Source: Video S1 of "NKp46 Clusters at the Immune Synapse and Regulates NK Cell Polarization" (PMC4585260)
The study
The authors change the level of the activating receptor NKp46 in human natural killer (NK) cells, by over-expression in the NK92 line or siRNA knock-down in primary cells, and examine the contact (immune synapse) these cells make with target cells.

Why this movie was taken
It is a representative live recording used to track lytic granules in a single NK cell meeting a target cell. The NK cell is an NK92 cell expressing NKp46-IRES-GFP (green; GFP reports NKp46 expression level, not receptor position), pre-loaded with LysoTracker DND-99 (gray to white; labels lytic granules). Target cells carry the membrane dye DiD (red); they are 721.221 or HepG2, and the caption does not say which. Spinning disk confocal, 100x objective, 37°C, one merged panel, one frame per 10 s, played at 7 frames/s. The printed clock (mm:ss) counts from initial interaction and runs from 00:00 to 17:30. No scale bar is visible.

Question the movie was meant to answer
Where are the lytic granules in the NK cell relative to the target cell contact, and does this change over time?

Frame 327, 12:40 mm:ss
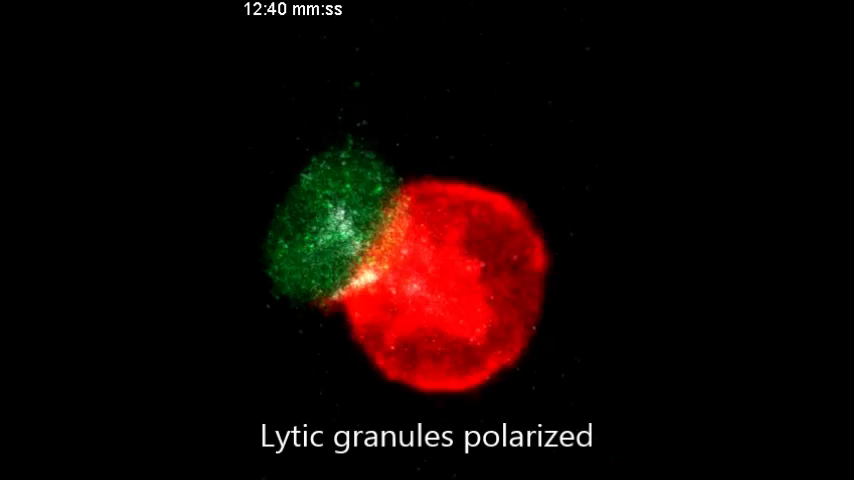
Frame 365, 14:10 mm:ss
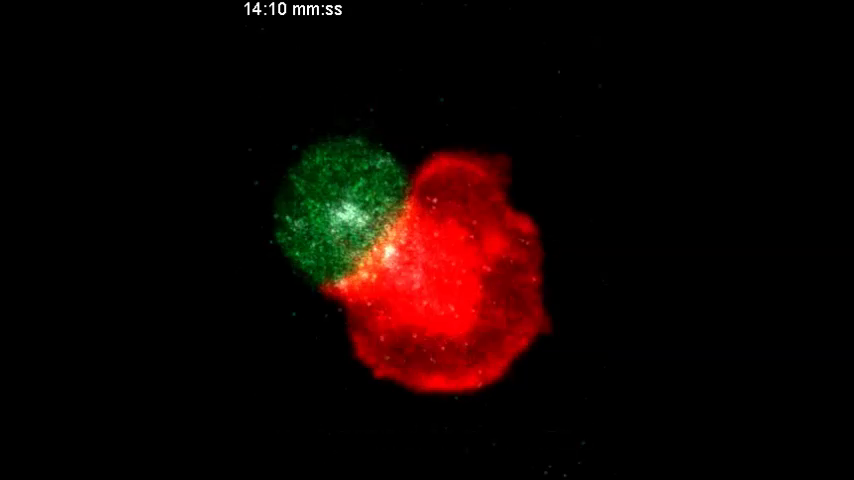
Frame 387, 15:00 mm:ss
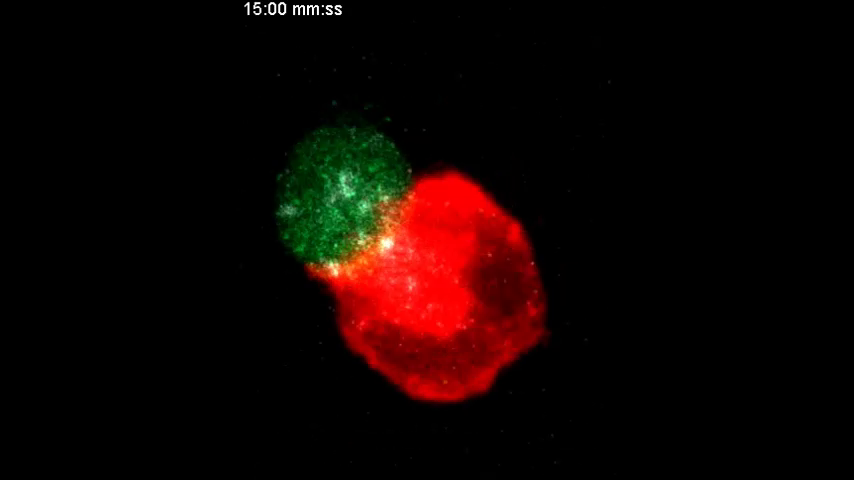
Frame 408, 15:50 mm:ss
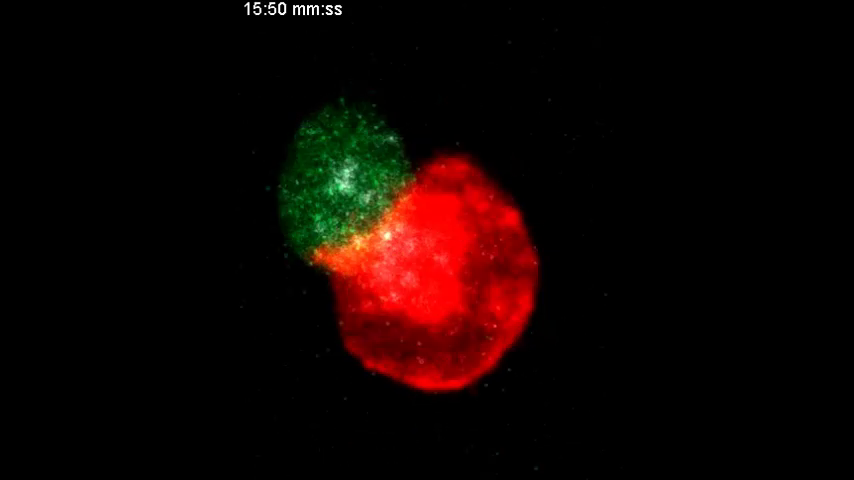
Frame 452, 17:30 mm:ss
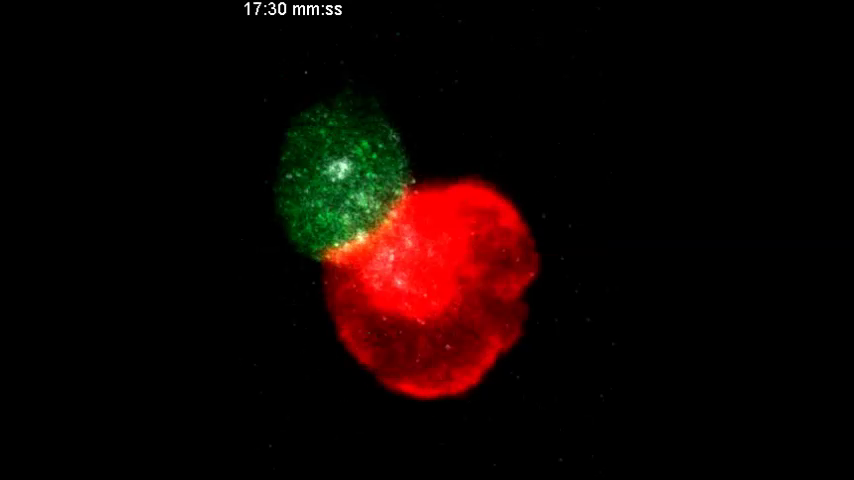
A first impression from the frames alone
LysoTracker-channel signal builds up inside the target and crowds behind the contact. Seen: a few pale specks are scattered in the target from the first minutes. After about 11:00 they become more numerous and brighter, and by 15:00-17:30 they form a cloud close behind the synapse. The cloud persists while the NK contact pool declines. Only the NK cell was pre-loaded. Known from other work: tumour cells can gather late endosomes or lysosomes at a killer-cell contact. Inference: target acidic organelles may take up dye leaked from the NK cell and move to the contact for defence or membrane repair. Transferred granule contents or DiD bleed-through are alternatives. The DiD-rich mass was already bright at 08:00-10:00 with less of this signal, which weakens simple bleed-through but does not exclude it.

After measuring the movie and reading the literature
Acid dye gathers in target behind killer contact
In the one killer-target pair filmed, a dye loaded only into the killer cell's acid compartments also builds up as a grainy cloud inside the target, mostly just behind the contact, as the killer's granules arrive there.

The limits come first. This is one conjugate in one merged movie, without an unloaded NK cell, a DiD-only target or an organelle tag. What the signal is, and where it came from, cannot be tested here.

The observation itself is real. A killer cell loaded with an acid-compartment dye meets a target carrying only membrane dye. Viewing the blue plane, which holds the grey dye layer alone, shows a grainy cloud growing inside the target. Its summed signal rises from 7.9k to 103k, and the rise survives moving the boundary 30 px into the target. Far target and background stay flat. The lone specks noted by the first reader do not multiply, and a faint rise begins before 11 min.

The second half of the claim, that the signal crowds toward the contact, needs narrowing. The cloud's mean distance falls, but a test made for this report shows why: dye is gained beside the contact, where blue per DiD-bright pixel goes from 5 to 32 after 11 min, while 45-60 px away it stays at 6-9. Texture matching finds no net motion toward the killer in any window after 11 min; earlier matches are too few. So gain near the contact is seen, and recruitment of vesicles is not. The target's DiD-rich mass does shift to the contact side, unevenly, and rolling could contribute.

The timing is suggestive. The bright NK pool at the contact jumps at 11:20; the main target growth follows after 12 min. The pool later falls by about two thirds while the cloud persists. Dye freed by the NK cell and trapped in target vesicles fits both the early faint deep signal and the later local gain. Entry of granule contents fits the later gain as well, so I raise that rival to 30%. NK overlap is weakened by low GFP, although green-minus-blue near the contact creeps up by about 3 units. DiD bleed-through is weakened by dark clipped pixels, but red clipping leaves it open.

The source paper uses the dye to time NK granules and does not mention it in targets in the passages read. Figure 4A shows the haze without comment. Target lysosome relocation to a killer contact is known with tagged organelles in melanoma, and CD63 vesicles gather opposite NK-92MI cells. What remains new is an incidental dye hand-over in one live pair. The useful next step is tagged target lysosomes with loaded and unloaded killers.

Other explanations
1. Granule contents or NK membrane entering the target, about 30% (raised after). For: gain is strongest beside the contact; the contact pool jumps at 11:20, before the main cloud growth after 12 min, and then falls about two thirds while the cloud persists. Against: faint deep signal precedes the main arrival, though small contact flashes at 7:00-7:50 could be early deliveries; no granule seen crossing; NK total does not fall clearly (355k-465k).
2. DiD bleed-through or display crosstalk, about 10%. For: the cloud lies in clipped red, and the DiD mass also moves to the contact, so hidden DiD brightness could peak there. Against: blue is 1.4-2.3 at red 140-245 early, and 54% of clipped pixels are below blue 6 late; blue per clipped pixel next to the contact goes from 2.4 to 32.
3. NK overlap, protrusion or out-of-focus glow, about 7%. For: green-minus-blue at 12-20 px creeps from 0 to 3.3, and the nearest band gains most. Against: cloud GFP 4-5 versus about 50 in the NK cell; rise survives a 30 px margin; green/blue ratio 1.16 late versus 1.18 at 6-11 min, near white elsewhere (early 1.08 in the same zone).
4. Target rolling or focus change, about 3% for the gain, but it could explain much of the DiD-mass shift. No z data seen. Far specks keep their density.

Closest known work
Nearest: PMC4785227 (passages opened), Khazen 2016: melanoma cells contacted by T cells rapidly relocate a CD107a-GFP lysosome/late endosome compartment to the synapse, with exocytosis after granule re-polarization. Same: target-side signal behind a killer contact. Differs: tagged target organelles and tested secretion there; here one NK92 pair, an untargeted dye loaded in the killer, and no vesicle movement shown.
PMC11458426 (passages opened): CD63 vesicles gather on the cancer side of NK-92MI contacts, mainly fixed cells. It cites Filali 2022 on late endosome/lysosome recruitment and repair (PMC8849291 could not be opened).
PMC6563383 (passages opened), PMC3149597 (word search, no match): no matching result found. PMC12358872: abstract only.
Left as new: only an incidental hand-over of NK-loaded LysoTracker signal to a target, timed in one live conjugate. I did not find that in 7 searches.

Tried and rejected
Vesicle movement to the contact: not supported by texture matching after 11 min; unresolved earlier. My first reading, that the cloud travels with the DiD mass, is withdrawn, because deep signal loss is small beside the near-contact gain. More scattered specks: rejected. NK-edge glow as the whole effect: rejected by margins. NK protrusion: GFP too low, with a small unexplained green excess. Proportional DiD bleed-through: not supported, not excluded because red is clipped. NK loss against target gain: undecided, NK total too variable.

